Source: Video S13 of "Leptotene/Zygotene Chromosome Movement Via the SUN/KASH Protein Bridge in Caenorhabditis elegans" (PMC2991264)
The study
The authors film SUN-1::GFP in germline nuclei of living adult hermaphrodites in early meiotic prophase (leptotene/zygotene), track its aggregates by hand, and compare wild type with meiotic mutants. SUN-1 is an inner nuclear membrane protein; its aggregates are taken to mark where chromosome ends attach to the envelope.

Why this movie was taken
Him-19 encodes a meiotic regulator, and in aged him-19(jf6) mutants formation of DNA double-strand breaks is likely defective. Here 2-day-old him-19(jf6) worms expressing SUN-1::GFP were gamma-irradiated (50 Gy) to make breaks and filmed 2 h later. A companion movie shows non-irradiated mutants. Greyscale is SUN-1::GFP only; chromatin is not labelled. Three panels side by side show three enlarged, independent nuclei. Frames are maximum projections of optical sections 1 µm apart. Stacks were taken every 5 s for 15 min; the file has 90 frames, so its exact frame interval is unsure. No clock is printed. Scale bar (left panel) 2 µm.

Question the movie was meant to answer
After irradiation, how is SUN-1::GFP distributed in these mutant nuclei, and how, if at all, does it change over time?

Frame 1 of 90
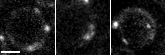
These germline nuclei hold SUN-1 unevenly in their envelopes, concentrated in a few aggregates and patches. SUN-1 spans the inner nuclear membrane and pairs with the KASH protein ZYG-12 in the outer one, forming a bridge to cytoplasmic microtubules and dynein. In wild-type worms, at leptotene/zygotene, chromosome ends attach through their pairing centres, SUN-1 gathers at those sites, and the aggregates travel along the envelope, merging into patches and separating again. This motion is thought to help homologues find and test each other. Aged him-19 mutants probably make too few double-strand breaks, and break-deficient spo-11 mutants show altered aggregate movement [PMC6823321]. Irradiation supplies breaks, so it asks whether they alone change that behaviour.

Two hours after irradiation, the left nucleus carries a compact focus on one side and a broader patch along another part of its rim. The middle one has most of its visible SUN-1 in a single crescent, which could be several clustered attachment sites; a brighter spot, cut off by the edge of the field, may belong to it or to a neighbour. The right nucleus keeps a dim, more continuous ring of SUN-1, about 4 µm across, with small foci; the very bright spot at its edge could belong to it or to a neighbour. Aggregates are therefore present, but chromatin is unlabelled, so chromosome attachment is inferred, and one frame cannot show whether they move.

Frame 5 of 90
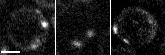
SUN-1 aggregates in these irradiated mutant nuclei are mobile: over roughly 20–40 s, they shift along the envelope and rearrange relative to one another. In the middle nucleus the crescent resolves into two lobes, the bridge between them thins, and two separate foci remain about 1.8 µm apart. It was therefore probably at least two attachment sites lying close together. The lower focus travels farther, about 1.3 µm, and ends on top of a faint spot that lay ahead of it. Their widening gap cannot be whole-nucleus drift, although both also shift in the same direction.

In the left nucleus the compact focus slides about 0.5 µm along the rim, toward the small patch above it, while the broad patch also shifts. The right nucleus's bright spot moves toward a nearly stationary focus and elongates along the rim, so it now looks more likely to belong to this envelope than to a neighbour.

Dynein pulling through ZYG-12 could explain such independent movements. Non-irradiated nuclei of the same mutant, filmed in the same study, also carry mobile aggregates, so motion by itself does not show an effect of irradiation.

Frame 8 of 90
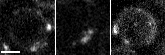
SUN-1 aggregates in the middle nucleus now come back together, so the earlier separation was reversible. The gap between the two foci shrinks steadily from about 1.8 to 1 µm, and a continuous SUN-1 patch joins them. One focus does nearly all the travelling, roughly 0.9 µm in 15–30 s, while its partner barely moves. Whole-nucleus drift cannot explain that. As the moving focus backs off, the faint spot reappears close to where it lay before the focus reached it. It is therefore more likely a separate, weaker attachment site than SUN-1 shed from the focus.

In the left nucleus the compact focus reverses and moves about 0.5 µm away from the small patch above it, while the broad patch becomes looser and more spread out. The right nucleus's bright aggregate briefly resolves into two lobes, so it may also be composite; its neighbouring focus hardly moves.

Joining, parting and reversing resemble wild-type prophase movements, and probably reflect changing dynein pulls on linked sites. Whether the joined foci carry homologous chromosomes cannot be told without chromatin labelling.

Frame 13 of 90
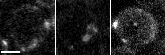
SUN-1 aggregates now change in size and cohesion as well as position, over about 25–50 s. In the middle nucleus the joined foci do not fuse fully: the upper one loosens within a frame or two into a patch about 1 µm wide, resolving into small spots, while its partner stays compact. Probably several weakly held sites, or SUN-1 spreading from one, make up that patch. The faint outlying spot persists and itself moves steadily away, its gap to the nearly stationary compact focus growing from about 1.2 to 1.8 µm, as expected of a separate small attachment site.

In the left nucleus the broad patch first consolidates, then a small spot lies apart at its end, and the compact focus broadens and dims. The right nucleus's two-lobed aggregate tightens again and travels about 0.5–0.7 µm along the rim, while a new focus strengthens inside the ring's outline, presumably on the envelope's upper or lower face. SUN-1 thus appears to exchange between gathered and dispersed states.

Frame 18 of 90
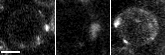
SUN-1 aggregates now mostly gather. In the middle nucleus the compact focus travels roughly 1.2 µm over about 20–50 s into the loose upper patch, which shifts only about half as far, and its boundary disappears, leaving one patch about 1 µm wide and nearly 2 µm long. Dynein probably brought these sites within optical resolution of one another, but projected overlap cannot show that chromosome ends have joined. The faint small spot travels about 1.1 µm the same way and fades, its gap to the focus staying at 1.7–2 µm until the merger. The two move together while the patch lags, so a shared nuclear shift can explain at most part of it; they may be mechanically linked or pulled alike.

In the left nucleus the broad patch quickly condenses, and its distance to the now tighter compact focus shrinks from about 2.6 to 1.6 µm.

The right nucleus's large aggregate stretches along the rim, then shifts back, while its sharpened neighbour hardly moves and the focus inside the outline disperses. Gathering is therefore local rather than nucleus-wide.

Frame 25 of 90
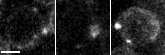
SUN-1's gathering lasts in the middle nucleus but not in the left one, so approach does not commit sites to stay together. Over about 35-70 s, the middle nucleus's merged patch keeps changing shape, briefly showing a side spot, then shortens into a rounder mass with one brighter point. Its sites probably remain close without fully blending. The faint outlying spot persists about 2 µm away, favouring a separate SUN-1 site after all.

In the left nucleus the condensed patch loosens, then spreads into a weak arc along the rim. The compact focus jogs one way and reverses while staying intact, and the small spot above moves off, widening their gap from about 1.8 to 2.5 µm.

The right nucleus's elongated aggregate compacts and shifts roughly 0.4 µm. Its neighbour dims, then sharpens again within about a frame, possibly through SUN-1 dispersing and regathering, though a focus slipping between optical sections would look similar.

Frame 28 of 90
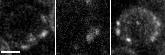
SUN-1 aggregates that had held together now come apart, over roughly 15-30 s. In the right nucleus the large aggregate stays compact at first, then stretches along the rim and divides into two foci about 0.9 µm apart with a clear gap. This strengthens the earlier hint that it was composite, probably two or more attachment sites pulled apart once dynein forces on them diverged. Its neighbouring focus barely moves, so nuclear drift cannot explain the split. Small foci also emerge along the opposite rim, where SUN-1 had been smoother.

The middle nucleus's rounded mass opens into two lobes about 1 µm apart, still joined by diffuse SUN-1, so its sites stayed distinct while clustered.

The left nucleus partly runs the other way: its weak arc regathers into two patches, and the small spot above reverses, travelling about 1.3 µm and closing its gap to the compact focus from about 2.5 to 1.6 µm. Gathering and dispersal thus continue side by side.

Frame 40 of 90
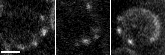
SUN-1 aggregates keep dividing over about 60-120 s, and the right nucleus's split was not immediately reversed. Its upper focus weakens within a frame or two, then persists as a faint spot while the gap widens from about 0.9 to 1.3 µm. The lower focus stays brighter, first edging toward its steady neighbour, then moving back. SUN-1 probably left the weaker site, though a change in depth could also dim it. The small foci on the opposite rim mostly smooth out again, so they were short-lived.

In the middle nucleus the two lobes stretch into a bent chain that resolves into a compact focus, a small spot about 1.2 µm away and a diffuse patch, strengthening the case for more than two sites. The focus ends roughly 1 µm from the faint outlying spot. The bright spot that had flickered at the very edge of the field since the first frame now comes fully into view nearly 4 µm away, possibly on the same envelope's far side.

The left nucleus's compact focus and upper spot stay about 1.5–1.9 µm apart, while the nearer patch condenses. Gathering at one site thus needs no nucleus-wide change.

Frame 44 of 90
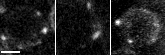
SUN-1 aggregates in two nuclei now recombine, so even well-separated sites can come back together within about 20-40 s. In the right nucleus the weak upper site brightens within a frame as its gap to the lower focus halves, from about 1.3 to 0.7 µm. The two then merge into one bright, round aggregate. The dimming noted earlier was therefore temporary and did not mean that site was lost. Their steady neighbour flickers without moving, and its gap to the pair grows to roughly 2.4 µm, so drift cannot explain the merger.

In the middle nucleus the compact focus travels about 1.3 µm to the nearly stationary small spot, forming an elongated patch and leaving the faint outlying spot behind. A weak SUN-1 trail briefly reaches toward the distant focus, supporting a shared envelope.

The left nucleus's compact focus sharpens while its nearer patches disperse into a faint arc. A bright spot also appears on the opposite side, but it may have entered the field from outside. Dynein probably pulls each site independently.

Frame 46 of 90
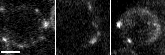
SUN-1 aggregates recently gathered in the middle and right nuclei now behave differently over roughly 10-20 s. In the middle nucleus the elongated patch stretches and begins to part: its brighter end travels along the rim toward the faint outlying spot, leaving a small spot about 1 µm behind, still joined by weak SUN-1. That recombination was therefore brief, perhaps because dynein pulls on the two sites diverged again. A faint SUN-1 arc reaches toward the distant focus, which strengthens the case for one envelope.

The right nucleus's merged aggregate stays together and edges about 0.3 µm toward its neighbour, narrowing their gap from about 2.4 to 2.0 µm.

In the left nucleus the compact focus moves roughly 0.7 µm and loosens into a broader patch with two bright points, so it too may be composite. The small spot above and the end of the arc also shift, in the same rotational sense, so slight nuclear turning probably contributes here.

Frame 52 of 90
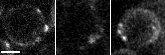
The right nucleus's SUN-1 sites abruptly redistribute along the envelope, probably as a local pull is released. Its large aggregate first edges outward with a weaker tail behind it, and the envelope appears drawn out toward it. Within one frame (about 5-10 s) that side rounds up and the aggregate divides into two foci about 0.7 µm apart. The long-steady neighbour slides about 0.6 µm toward them, making a chain of three. The opposite rim barely moves, so drift does not explain this; dynein pulling outward, then slackening, could, although local tilting might contribute.

In the left nucleus the compact focus tightens again, while the small spot above approaches to about 1.1 µm, then retreats to 2 µm without merging. The bright spot opposite now lies just outside the visible envelope, so it more likely belongs to a neighbour.

The middle nucleus's stretched patch first resolves into a compact focus and two weaker spots strung along the rim about 0.8–1 µm apart. The chain then loosens, with weak SUN-1 filling its gaps, though its three sites stay recognisable. The faint outlying spot persists about 1.4 µm away, and the distant focus brightens, then fades.

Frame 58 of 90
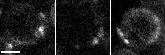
SUN-1 sites keep changing partners over about 30-60 s, and recruit dispersed SUN-1 as well as compact foci. In the left nucleus the end of the arc draws toward the compact focus, closing about 1.5 µm and merging within two frames. The focus then jumps back about 0.8 µm, leaving loose SUN-1 behind, but the two rejoin as a broad patch from which a bright focus re-emerges. This contact is probably unstable, with dynein pulls alternately parting and combining the sites.

In the right nucleus the two upper foci briefly close up. The lower one then leaves its partner and shifts about 0.4 µm toward the neighbour. The chain ends as a nearly straight line about 2 µm long, its upper end again jutting past the round outline. That supports local outward pulling on the envelope, though projection could mimic it.

The middle nucleus's diffuse SUN-1 regathers into a focus with a weaker patch about 1 µm away. The faint outlying spot draws away to roughly 2 µm.

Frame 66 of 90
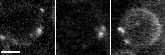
SUN-1 sites regroup in the middle and right nuclei over about 40-80 s, while two sites in the left nucleus draw apart. In the right nucleus the chain of three breaks up: its two upper foci come together, briefly spread along the rim, then tighten into one bright aggregate. The neighbour, brightest at the start, dims abruptly midway yet stays in place about 1.3 µm away. SUN-1 may have left that site, but a change in depth could also dim it.

In the middle nucleus the focus travels roughly 1 µm toward the nearly stationary weaker patch. They approach unevenly, ending about 0.65 µm apart in one lobed cluster. The faint outlying spot follows, keeping about 2 µm behind the focus, so slight nuclear turning may contribute, though it cannot explain the closing gap.

The left nucleus's compact focus loosens into a patch about 1 µm wide as the upper spot moves off, widening their gap from roughly 1.4 to 2.2 µm, with one reversal. The arc briefly forms small foci, then disperses.

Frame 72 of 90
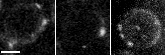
SUN-1 sites in the right nucleus separate again while those in the middle nucleus draw tighter, over about 30-60 s. In the right nucleus the bright aggregate loosens, stretches along the rim and briefly recompacts, then divides into two foci that part to about 0.9 µm. The neighbour keeps its place at first, then slides roughly 0.4 µm away and ends brightest of the three, so its earlier dimming did not mean the site was lost. The focus inside the outline also sharpens.

In the middle nucleus the two lobes blend within a frame, and the patch spreads and shifts before compacting into one round focus. The faint outlying spot hardly moves and sharpens, now about 2.4 µm away.

In the left nucleus the compact focus travels about 1 µm toward the upper spot, which then moves on. Aggregates across the nucleus shift in the same rotational sense, so nuclear turning probably contributes, but a weak spot behind the focus makes no net advance, and the gaps change. Local pulls therefore probably act too.

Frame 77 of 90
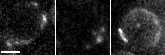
SUN-1 sites in the right nucleus gather into their tightest array yet, over about 25-50 s. The upper end slides about 0.4 µm down the rim first, briefly closing on the middle site. The middle site then moves on toward the neighbour, so all three stand apart again, before the neighbour slides roughly 0.5 µm back toward them, mostly within one frame. The chain shortens from about 2.1 to 1.3 µm, and weak gaps fill until the sites form one bright bar. The opposite rim hardly shifts, so drift cannot explain this; the sites at both ends converge, perhaps because dynein pulls them along a shared track. The bar looks nearly straight, but over so short a length a round envelope would bulge only about 0.1 µm, so its shape does not show that the envelope is flattened.

In the middle nucleus the round focus stretches, loosens and briefly recompacts, then parts within a frame into two foci, about 1.1 µm apart by the end. The brighter one heads toward the faint outlying spot, narrowing their gap from about 2.5 to 1.5 µm.

The left nucleus's focus leaves a weak spot up to 1.4 µm behind, then falls back and rejoins it as an elongated patch, as if still tethered. Its arc draws into a thin row of small foci.

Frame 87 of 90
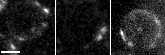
SUN-1 sites loosen in the right nucleus and regroup elsewhere, over about 50-100 s. The right nucleus's bar stretches within two or three frames into a longer chain along the envelope's curve, so its tight gathering was brief. Its upper end stays brightest, while the lower neighbour dims and shifts about 0.6 µm along the rim, of which slight drift explains only part. Bar and chain both follow the round envelope about equally well, so the cluster probably spread along it without the envelope itself changing shape.

In the middle nucleus the two foci blend into an elongated patch, which lengthens to about 1.5 µm, then resolves again into two foci about 1 µm apart. The outlying spot fades, its gap reopening to roughly 1.7 µm.

In the left nucleus the compact focus sheds its tail, which persists as a weak spot. It stays put, then abruptly moves about 0.7 µm toward the nearly stationary upper spot, probably a renewed local pull. Two foci in the arc also part to about 1.2 µm; the outer, brighter one may belong to a neighbour.

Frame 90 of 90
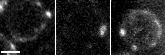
SUN-1 sites are still separating and regrouping at the end of the movie, within about 15-30 s. In the right nucleus the chain finally breaks. The lower neighbour moves about 0.5 µm along the rim, mostly within one frame, while the upper sites stay put and tighten into one round aggregate. The gap, now nearly empty of SUN-1, opens from about 1.4 to 2 µm, suggesting that local pulls diverged.

In the middle nucleus the two foci hold about 1 µm apart, then close to roughly 0.5 µm in the last frame, as the outlying spot lags. In the left nucleus the compact focus reverses, moving about 0.5 µm from the upper spot, and the arc's inner focus spreads along the rim.

Throughout, SUN-1 remains in mobile aggregates with no lasting trend toward one cluster or even dispersal. Joining and parting of this kind are seen in wild-type prophase, and also in the study's non-irradiated nuclei of this mutant, so irradiation is not needed for them. Frame for frame, these three nuclei rearrange SUN-1 somewhat more slowly than the study's nuclei with wild-type SUN-1::GFP, but they are a small sample.

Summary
SUN-1 and ZYG-12 bridge the nuclear envelope, probably linking chromosome ends inside to dynein and microtubules outside. In these irradiated him-19 nuclei, SUN-1 aggregates moved, joined and parted from first frame to last, about 7.5–15 min given the uncertain frame interval. In the middle nucleus, a crescent resolved into two foci by frame 5 (about 20–40 s), merged by frame 18 (1.5–3 min), then parted and regrouped repeatedly, ending as two close foci. In the right nucleus, the large aggregate split at frame 28 (2–4.5 min), recombined by frame 44 (3.5–7 min), and formed a bar with its neighbour at frame 77 (6–13 min) that had broken up by frame 90. In the left nucleus, a compact focus slid back and forth while a broad patch condensed and spread into an arc. The fastest shifts, about 0.5 µm in one frame, imply 50–100 nm/s or more, near the 125 nm/s average reported for wild-type aggregates [PMC6823321]; most steps were much smaller. Slight nuclear turning contributed, but changing gaps between sites require independent movement, probably dynein pulls.

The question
The movie answers this partly. It shows clearly that SUN-1 is unevenly distributed two hours after irradiation, in a few foci and patches alongside a weaker envelope pool, most obvious in the right nucleus (frames 1, 44 and 90). It also shows the distribution changing continuously and reversibly: merging at frames 18 and 44, splitting at frames 5, 28 and 90. No lasting trend toward one cluster or even dispersal appears. The kind of movement resembles wild-type early prophase. However, non-irradiated him-19 nuclei in the companion movie also carry aggregates that move, join and part, so irradiation was not needed to start this. The pattern here also persisted longer than in the study's nuclei with wild-type SUN-1::GFP, irradiated or not (correlation after five frames about 0.6–0.75, against 0.4–0.55), and at least as long as in most non-irradiated mutants (0.5–0.65). That gives no sign that breaks speeded the movement up, assuming equal frame sampling; one reason could be that HIM-19 is thought to support the kinase CHK-2 [PMC9412189], which breaks alone may not replace. The movie cannot show that chromosome ends ride in the aggregates, and three selected nuclei cannot show how typical this is.

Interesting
1. The right nucleus's main aggregates stay on one side, while the opposite rim keeps smoother SUN-1 with only short-lived foci (frames 1–90). Attachment sites may be confined to an envelope territory. I am fairly sure of the pattern in this nucleus, but not of its generality. Three-dimensional tracking with chromatin and pairing-centre labels, in many nuclei, would test it.

2. That nucleus's outline juts out at frames 49–50, with the aggregate about 0.4 µm beyond a round contour, then rounds up within one frame as the aggregate splits; the chain at frame 58 is again unusually straight. Local force may deform the envelope. The bar at frame 77 gives no support, because it follows the round contour. My confidence is low to moderate, since projection could mimic this. Finer optical sections with an independent envelope marker, with and without dynein or microtubule disruption, would test it.

3. Foci dim and recover almost in place, such as the right neighbour, which loses roughly a third of its brightness relative to the envelope or more, then recovers (frames 62–72). Changes in display brightness do not explain it. SUN-1 may exchange at a persistent site. My confidence is low, because changes in depth could explain it. Photobleaching single foci, with a second label on the pairing centre, would distinguish exchange from focus loss.

